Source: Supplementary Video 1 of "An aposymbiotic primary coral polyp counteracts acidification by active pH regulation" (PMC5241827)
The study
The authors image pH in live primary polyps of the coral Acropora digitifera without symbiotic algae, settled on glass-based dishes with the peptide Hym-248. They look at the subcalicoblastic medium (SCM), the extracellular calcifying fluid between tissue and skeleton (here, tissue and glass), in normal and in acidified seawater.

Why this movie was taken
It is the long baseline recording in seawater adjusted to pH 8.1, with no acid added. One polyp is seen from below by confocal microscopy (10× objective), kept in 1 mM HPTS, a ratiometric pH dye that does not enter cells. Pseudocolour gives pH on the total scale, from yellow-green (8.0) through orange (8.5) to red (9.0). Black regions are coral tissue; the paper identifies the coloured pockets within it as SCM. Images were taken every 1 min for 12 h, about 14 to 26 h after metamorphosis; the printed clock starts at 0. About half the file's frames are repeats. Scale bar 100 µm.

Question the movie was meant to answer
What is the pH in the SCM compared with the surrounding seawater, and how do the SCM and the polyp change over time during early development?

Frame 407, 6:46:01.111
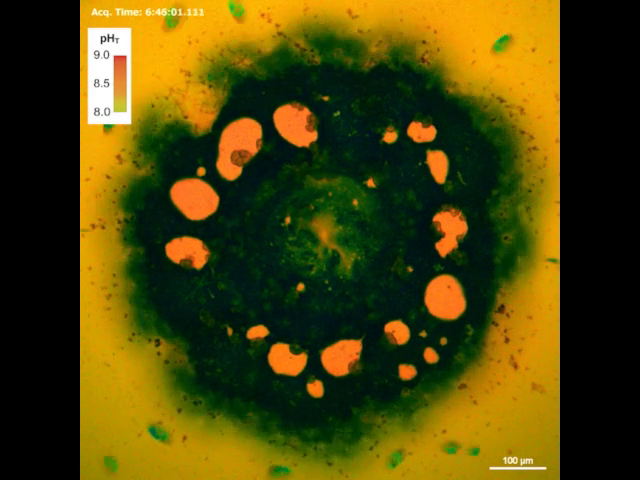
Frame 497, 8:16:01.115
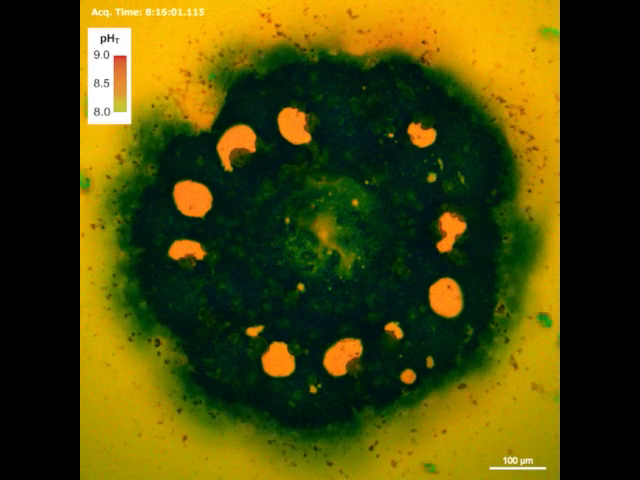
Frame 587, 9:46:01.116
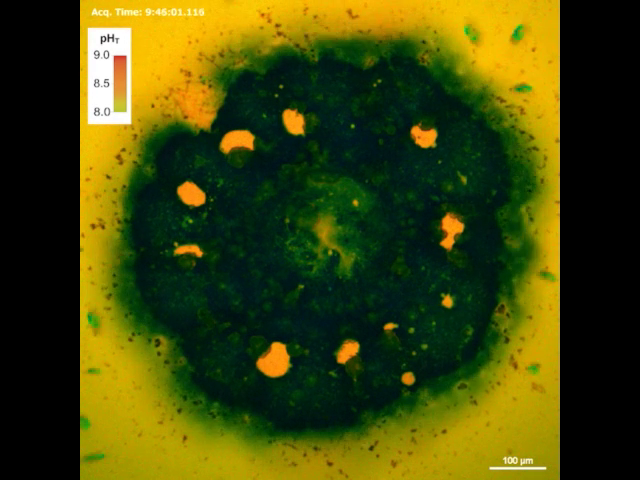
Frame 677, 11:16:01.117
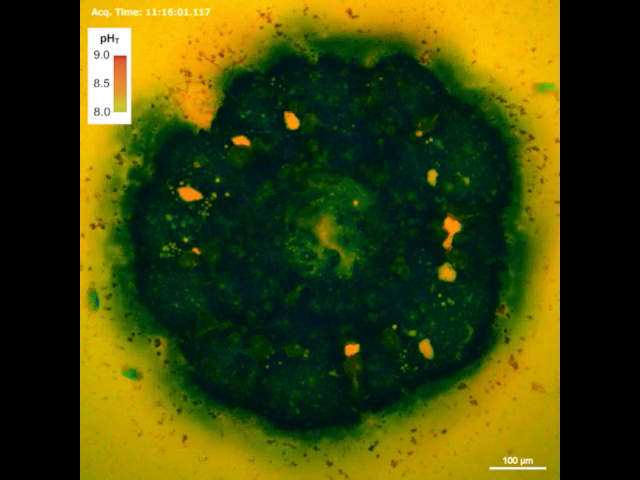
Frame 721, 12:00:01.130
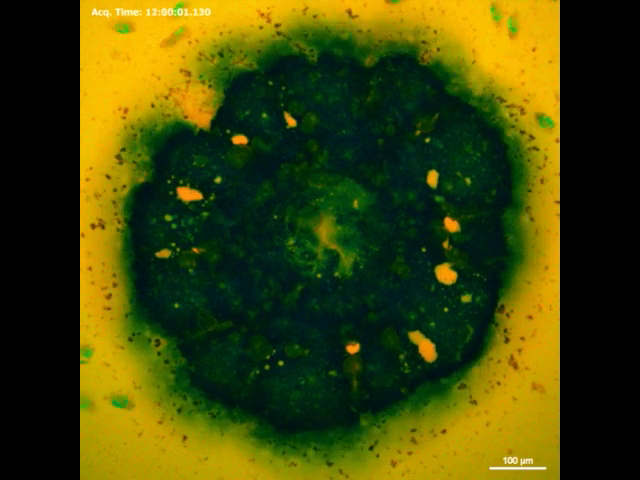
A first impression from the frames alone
The pulsing pocket refills without a visible fall in pH. Seen: through several halvings and refills the pulsing pocket keeps a high reading in the sampled frames, including near its minimum (frame 700) and after refilling (frame 721), whereas new pockets start near or below seawater. Inference: simple refilling with seawater should dilute the alkaline fluid. The inflow may come from a connected alkaline reservoir such as a film under nearby cells, or the cells correct pH within the refill time. The contrast implies at least two routes by which fluid enters the SCM.

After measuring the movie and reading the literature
Coral fluid pocket pulses without losing alkalinity
In one young coral, one shrinking pocket of skeleton-forming fluid collapsed within minutes and refilled over 18-30 minutes four times, with no fall in displayed pH during any refill, which ordinary pH control against a seawater leak can explain without a second entry route.

First, what cannot be tested: the file holds colour-coded pH in one optical plane, so true volume, raw dye ratios and dye entry during a refill are out of reach. The cause of the behaviour stays inferred.

What is seen is one pocket of calcifying fluid, in one polyp, pulsing late in the recording. It collapses within minutes and refills almost linearly over 18-30 minutes, four times between 10 and 12 h. In 4 of 4 refills the displayed pH does not fall: three are flat within 0.015 and the fourth rises by 0.044. This holds over 15 measurement settings. A closed pocket topped up with seawater at pH 8.2 should fall by 0.06-0.11. The same measure detects a 0.15 dip in this pocket at 2.8 h, as Fig. 1g does.

Some results go the other way. At the fourth trough pH reads 8.34-8.36, when the pocket is dim. Correcting for brightness makes all four refills slightly negative, the second by 0.04. New pockets do read lower, but dim edges of old alkaline pockets read low too; 0.05-0.1 remains at matched brightness. 'Below seawater' is not established.

The reader's inference was that constant pH with low-pH new pockets implies two entry routes. It does not follow. Dye in Video 2 filled 5 of 5 pockets with a time constant near 5 minutes. If pumping balances such a leak, refilling with plain seawater should cost only 0.01-0.03 pH unit. But in Fig. 3d another polyp fills more slowly, and then the expected fall, 0.03-0.06, is larger than seen in the longest refill. The pocket's early recovery, 0.11 unit in 4-6 minutes, shows ample pumping capacity, though at a younger stage. I favour pump-leak balance at about 60%; shape change, alkaline secretion or a hidden film remain open.

Repeated pulsing was not found in Videos 2-4. In Video 4, three pockets collapse once and two begin to refill; they look greener and dimmer, so they do not support constant pH. Other pockets in the main movie do not collapse in step (3 of 48).

The source paper describes leak and alkalisation but plots pH only to 18 h. The nearest paper, PMC5627507, already reports periodic pulsing of small SCM pockets. What remains new is pH followed through four cycles of one larger pocket: a modest extension. Raw ratios with z-stacks and a dye step during refill would decide.

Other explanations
Probabilities overlap; mechanisms can act together.

(1) Alkaline reservoir or film under neighbouring cells, about 15%. For: flat or rising pH if leak is slow. Against: no orange connection seen at the four collapses; a sub-resolution film is not excluded.

(2) Cells secrete already alkaline fluid, about 20%. HPTS dilution would test it, but brightness is near ceiling, so untested.

(3) Shape change, flattening or lifting at the glass with little fluid exchange, about 25%. For: dimmer troughs. Untested without z-stacks.

(4) Display hides a fall, about 15%. For: brightness-corrected refill 2 is -0.041. Against: a 0.15 dip is detected, and results hold over 15 settings.

(5) New pockets really start low: partly; 0.05-0.1 remains at matched brightness. Even if real, younger pockets with less pumping would do; two routes do not follow.

(6) Polyp-wide contraction, under 10%. Coincident drops above 10% in other pockets: 3 of 48 pocket-events, against 4.65 expected from time shifts (many pockets were too small to count). Outline trace was too noisy.

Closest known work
Nearest: PMC5627507 (opened), same group, species and stage. It highlights 'periodic pulsing activity of the pockets of SCM': one pocket contracted by 20 min and recovered by 60 min; contractions were seen in all small (about 10 um) pockets, while large ones did not disappear over hours. Same: pulsing and broad timescale. Different: calcein, no pH. Left as new: displayed pH through four cycles of one larger pocket.

PMC5241827 (source, opened): dye leak and active alkalisation; no late pulses.

PMC3103511 (passages opened): elevated pH under calcifying tissue in Stylophora, and a model with paracellular seawater entry; no pulses in the passages read.

PMC6362028: search result only, not opened. PMC13371026 was requested by mistake, is unrelated and not used.

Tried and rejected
Repeated frames: none among kept frames. Threshold and core size: result unchanged in 15 settings. Synchrony with other pockets: 3 of 48, not above chance. Polyp outline: too noisy. Area-pH coupling in Video 3: mixed signs, -0.66 to +0.39. Corrected from my first report: Video 4 lasts 1 h, not 30 min, and does contain collapses; the single fast leak rate was too generous. A first Video 3 script ran out of memory and was rerun.

